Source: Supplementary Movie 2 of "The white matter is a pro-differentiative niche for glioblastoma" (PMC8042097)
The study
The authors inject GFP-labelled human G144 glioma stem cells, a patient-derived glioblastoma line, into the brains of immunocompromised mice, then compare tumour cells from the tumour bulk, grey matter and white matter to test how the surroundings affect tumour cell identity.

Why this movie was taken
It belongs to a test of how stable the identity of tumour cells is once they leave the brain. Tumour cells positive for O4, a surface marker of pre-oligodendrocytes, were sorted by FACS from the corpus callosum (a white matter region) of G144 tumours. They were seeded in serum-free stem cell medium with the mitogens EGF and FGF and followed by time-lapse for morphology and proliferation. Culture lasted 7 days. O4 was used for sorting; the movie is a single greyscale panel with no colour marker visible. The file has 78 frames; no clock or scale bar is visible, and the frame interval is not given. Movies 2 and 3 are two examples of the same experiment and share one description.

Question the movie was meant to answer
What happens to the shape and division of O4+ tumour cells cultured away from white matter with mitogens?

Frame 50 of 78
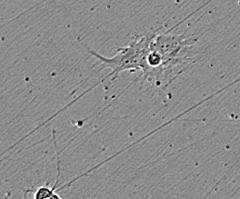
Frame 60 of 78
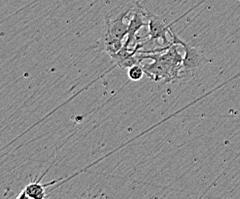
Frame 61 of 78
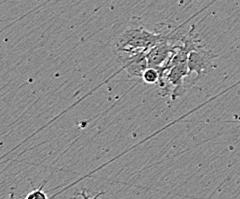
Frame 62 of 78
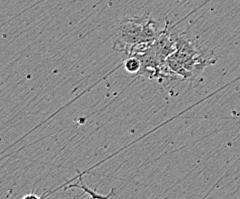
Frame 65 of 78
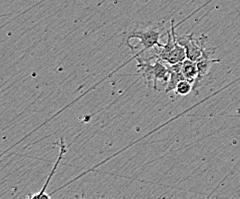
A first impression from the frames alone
Clone growth falls well short of its own early division pace. In the frames, visible mitotic rounding comes at about frames 29, 41 and 54, so one cycle takes 12-13 frames. Four cells are present by frame 43. If every cell kept that pace, the remaining 35 frames (nearly three cycles) would give well over twenty cells by frame 78. I count only about nine, including the two star-shaped cells. After frame 54 I see no convincing mitotic ball, and no obvious death within the family. It is known that mitogens do not keep all cells of a glioma clone cycling. My inference is that part of this clone slowed or paused despite EGF and FGF, around when the family became a crowded contacting group and produced star-shaped members. The question for this movie would then have a graded answer: re-entry into the cycle, followed by uneven continuation. Missed divisions within the overlapping patch, cells beyond the field edge and the frame gaps are the main alternatives.

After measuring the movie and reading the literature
One tumour cell family falls a round short
In one filmed family of brain tumour cells, three rounds of division gave about eight cells on schedule, but by the last frame only about 9 to 12 could be counted where 16 were due, so most of the eight seem not to have divided again; why is untested.

What could not be tested comes first. The cells carry no nuclear label, I could not track individuals through the overlapping patch, and the figure of this experiment (Supplementary Fig. 6) was not available. The other example, Movie 3, ends too early to judge. The claim therefore rests on one clone, counted by eye.

The early pace holds. One O4+ glioblastoma cell, taken from white matter, gives mitotic balls in its family at frames 29, 41 and 54, so a round takes 12-13 frames. Two cells are present at frame 30, four at 44-46, and about eight at 58-60.

The shortfall is real in direction but smaller than stated. Whole rounds at that pace make sixteen cells due by frame 78, not well over twenty. I count nine bodies, with up to three doubtful ones. So about 1-4 of 8 cells divided after the eight-cell stage. Cells beyond the edge are nearly excluded, because frame 78 is displaced and shows clear ground at the top and right.

Several measurements lean the other way. Patch area keeps rising, as much after eight cells as before. A round cell at frame 65 may be a division the first reader missed. Only 3 of the first 7 divisions showed a clear ball, so their later scarcity says little. Movie 3 divides at frames 33, 50 and 64-66 without slowing, including cells that touch.

The best reading, about even odds, is uneven cycling in this clone. Two of its cells leave the patch at frame 66, become compact and branched, and do not divide in twelve frames; that is only about one round, and the upper one also brightens as if stressed. Their identity is inferred. Cause, whether differentiation, contact, mitogen supply or chance, is untested. Undercounting remains a serious rival.

The source paper makes non-cycling members unsurprising: cultured SOX10+ G144 cells take up EdU at about 1%, against about 17% for SOX10- cells (Fig. 7h). Its text reports that about 20% of O4+ cells re-enter the cycle, and I found no clone size or later slowing. The nearest paper I opened films normal oligodendrocyte progenitor clones, whose division probability falls and differentiation rises by generation. What is left as new is one possible tumour example of that pattern. More clones with a nuclear reporter, followed two rounds longer, would decide it.

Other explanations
1. Undercount in the overlapping patch, about 0.25. For: flat unlabelled cells, area still rising, doubtful nuclei at frame 78. Against: cells are spread apart in frame 78; reaching 16 needs at least four more unseen nuclei.
2. Ordinary spread of cycle times without any pause, about 0.15. Rounds of 12-17 frames are seen in the two movies. Against: at least half of the eight would need 18-24 frames or more.
3. Mitogen or handling effect, about 0.05. Medium is changed every 3 days and field jumps suggest handling. Movie 3 still divides at 64-66, if handled alike. Untested.
4. Death, stress or loss, about 0.05. No member is seen to vanish, but the upper star rounds and brightens, and the passenger cell is lost between 77 and 78.
5. Contact as sole brake: not favoured. Movie 3 cells divide while touching, and the stars stop after leaving the patch. Untested.
6. Cells off the field: nearly excluded by frame 78.

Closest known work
Nearest, opened: PMC1481529, time-lapse of rat O-2A/oligodendrocyte progenitor clones. Cycle length tends to rise and division probability falls with generation while differentiation rises; mean cycle 22-28 h. Same: later generations of a clone divide less as members differentiate. Differs: normal rat cells, death common, not sorted O4+ tumour cells. What is left as new: only that one re-entered O4+ glioblastoma clone may do the same, from a single unlabelled example.
PMC8186478 (opened in part): transient G0-like state in neural stem cells and glioma; glioma stem cell isolates double in 30-40 h. Differs: single-cell RNA, no clone filmed.
PMC6104045 (opened in part): asymmetric fate of mouse OPC pairs. Differs: pair assay.
PMC8042097 (source, opened): SOX10+ G144 cells hardly take up EdU.
Not opened, search openings only: PMC8909138, PMC10417372, PMC8784315.

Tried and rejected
Patch area as a cell count: rises steadily, cannot separate 9 from 16. Nucleolus-dot counting: many false dots on isolated cells. Round passenger cell as an arrested sister from a division at 10-11: halo radii do not separate daughters from undivided cells, so its origin is open and it is left out of all counts. Background correlation to find frame gaps: no clear gap, and it is not a clock. Star-body area as a test for hidden division: no step change, but it cannot exclude two overlapping cells in the two-lobed upper star at frame 78.

